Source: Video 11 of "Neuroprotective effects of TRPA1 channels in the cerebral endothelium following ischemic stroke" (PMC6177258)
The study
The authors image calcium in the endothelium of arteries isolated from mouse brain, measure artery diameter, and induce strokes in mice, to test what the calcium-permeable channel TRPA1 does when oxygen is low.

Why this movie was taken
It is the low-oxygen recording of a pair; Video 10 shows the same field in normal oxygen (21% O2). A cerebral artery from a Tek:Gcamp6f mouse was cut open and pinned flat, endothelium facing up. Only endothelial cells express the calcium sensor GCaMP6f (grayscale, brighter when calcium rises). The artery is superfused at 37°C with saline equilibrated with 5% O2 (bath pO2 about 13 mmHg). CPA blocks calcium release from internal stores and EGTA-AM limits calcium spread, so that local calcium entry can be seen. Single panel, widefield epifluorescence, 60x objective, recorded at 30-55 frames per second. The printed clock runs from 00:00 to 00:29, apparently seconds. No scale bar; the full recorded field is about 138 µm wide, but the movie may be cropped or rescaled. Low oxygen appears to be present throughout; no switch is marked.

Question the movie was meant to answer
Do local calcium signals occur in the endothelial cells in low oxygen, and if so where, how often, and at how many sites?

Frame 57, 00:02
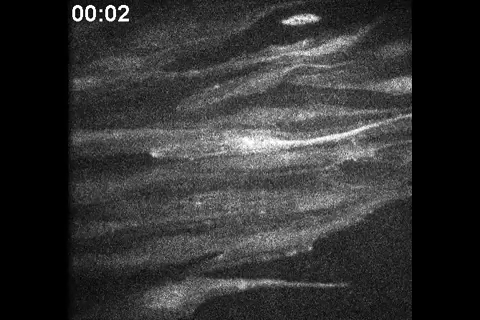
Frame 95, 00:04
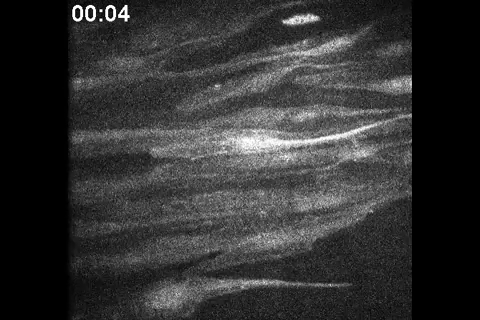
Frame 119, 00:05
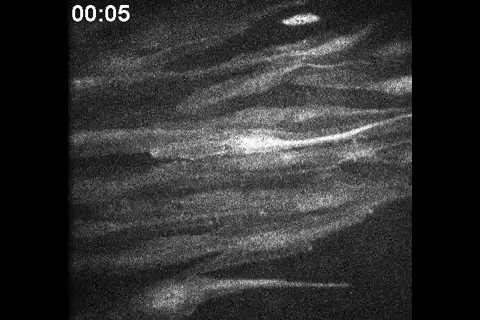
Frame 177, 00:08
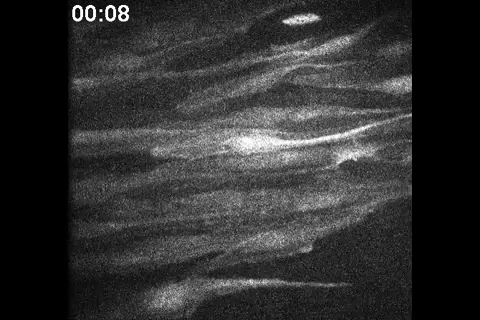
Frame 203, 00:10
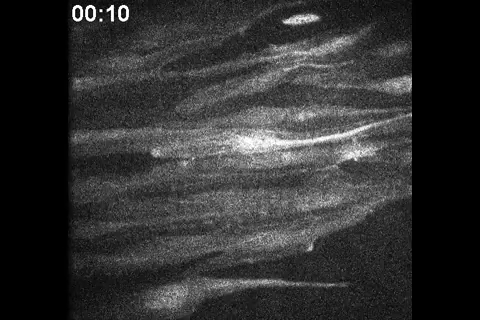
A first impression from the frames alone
One entry site switches from roughly one-second events to a plateau of about twenty seconds. Seen: the tip brightens and fades near 00:03 and again, more weakly, near 00:06. It relights near 00:10, climbs in steps, peaks near 00:18, returns to its plateau and is still lit at 00:29. The spot stays compact and the cell behind it barely changes. Known: GCaMP6f alone cannot hold a signal this long, and CPA should prevent store cycling. Inference: the same channels entered a persistent gating mode, through oxidation, calcium-dependent potentiation or cooperative opening. Alternatively, local extrusion failed, for example because low oxygen reduced ATP at a thin tip. The return from the peak to the former plateau suggests extra channels opened on top of a steady group. The notes report a long-lasting site in the normoxic movie too, so this is not shown to be specific to low oxygen.

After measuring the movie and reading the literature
Calcium spot in one cell stays on
At the tip of one artery-lining cell, brief local calcium signals gave way to one that stayed on for about 20 seconds until the recording ended, and another spot stayed on about as long in the normal-oxygen recording; what keeps them on was not tested.

What could not be tested comes first. No movie removes calcium or adds a channel blocker while a long signal is on, so its cause is inferred. The change from brief to long signals was seen at one site in one movie, 1 of 18 candidate long sites plotted, and in none of the five other movies opened.

The observation is real. At the blunt tip of one endothelial cell, the signal rises and falls near 3 s (1.51 times baseline) and near 6 s (1.17). From about 9.6 s it climbs, peaks at 1.89 near 19 s and settles near 1.57 until the recording ends. It is the longest of 199 components. The clock is even, drift is below half a pixel, the cell behind is nearly flat and few pixels saturate. A slow rise in field brightness and sharpness coincides in part, but the tip was dim at 2 s, soon after the field had been equally bright and sharp.

Increments on the plateau fade no more slowly than earlier events (two fits each, one further fit failed). That argues against failed pumping and for continuing entry, but on few events. The plateau is centred 1.3-1.8 µm further into the cell than the early events, so 'the same channels changed mode' is not shown; a neighbouring cluster may have joined. Clean amplitude steps and a separate long-duration class were looked for and not found. Three other plotted sites also rise after 10 s, so the trigger may not be private to this cell.

Low oxygen is not needed for a long signal. In the normoxic recording another site is silent for nearly ten seconds, then stays on for about 20 s, with notches that fall most of the way to baseline in about half a second. A small disturbance in control traces occurs near its onset. Whether low oxygen promotes the brief-to-long change is untested.

In the parts examined, the source paper does not report this. Sparklets average about 0.4 s, duration axes stop at 0.8 s, and the hypoxia example trace returns to baseline. Fig 4, its supplement and Fig 1 supplement 3 were read only as captions. The nearest opened work is a review noting persistent sparklet sites of clustered smooth-muscle L-type channels; cooperative endothelial TRPV4 sparklets are also known. What remains new is one example in brain-artery endothelium, channel unknown. The decisive step is to remove calcium or apply the TRPA1 blocker during a plateau, and to record for minutes.

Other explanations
1. A neighbouring cluster switched on, rather than the first changing mode: about 30%, included in the 65% above. For: inward shift, larger area, 15.5-s increment at x 159.7 but 12.6-s increment at 154.9. Against: footprints overlap under widefield blur, and a stronger source filling a tapered tip could also shift inward.

2. Extrusion failure (low ATP, thin tip): about 13%. Against: decays not slower (few fits); long signal in normoxia. A partial failure is not excluded.

3. Local thickening, focus or movement: about 8%. For: slow 5% field and 12% sharpness change, one-colour sensor. Against: edges fixed, neighbours flat, tip dim at 2 s soon after the field was equally bright and sharp.

4. Residual store or mitochondrial calcium: about 8%. Not testable here.

5. Other or unknown, about 6%, including a mechanical trigger. Control traces dip briefly near 10-11.5 s in Video 10 and near 13 s in Video 5 around the time the long sites start, hinting at a small disturbance; no such dip is clear at 9-10 s in Video 11.

Separate qualifier: low oxygen as a necessary cause of long signals is counted against by Video 10. Low oxygen as a cause of the brief-to-long change itself is untested (1 site in hypoxia, 0 in normoxia, one recording each).

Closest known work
Nearest opened: PMC8607693 (review, passages), which states that clustered L-type channels in smooth muscle show 'persistent activity' recorded as calcium sparklets (citing Navedo 2005 and Amberg 2007; originals not opened). Same: persistent local entry sites. Left as new: a persistent-looking site in brain-artery endothelium with a visible change from brief events, channel unknown.

PMC3765507 (opened): cooperative endothelial TRPV4 sparklets via AKAP150/PKC. Same: clustered local entry in endothelium. Differs: TRPV4, mesenteric artery, no 20-s event described in the abstract.

PMC6177258 (source, opened): TRPA1 sparklets of the same size with multi-channel levels, about 0.4 s.

PMC7139994 (passages): carotid endothelial events, medians 1.25 s (wild type) and 4.25 s (TRPV4 knockout); entry not isolated.

PMC7935492 (passages): brain capillary TRPA1; no single-site plateau in what I read. PMC9922848 (passages): nothing relevant found. PMC4701461 (listing only): long-lasting sparks from ryanodine receptors, release rather than entry.

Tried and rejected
- Drift, focus, bleaching, saturation, repeated frames: none explains the trace, though a slow field change coincides in part.
- Slower clearance on the plateau: not found, with 2 fits before and 2 during; one fit failed.
- Separate long-duration mode: not found; durations form a continuous tail in four movies. The detector merges neighbours and counts slow drifts.
- Discrete levels: a base and a plateau peak only, no even ladder.
- Hypoxia needed for long signals: counted against; components over 5 s are 7 of 199 (hypoxia), 8 of 133 (normoxia), 9 of 93 (vehicle), 6 of 102 (4-HNE), some being slow drifts.
- Same tip in normoxia: tissue about 11 px lower in Video 10. Spot (155,162) shows slow variation, no comparable plateau, but the tip looks different there, so weak. The first, unshifted comparison was not used.
- Videos 7 and 9 give near-identical traces at matched sites, so they are not independent.

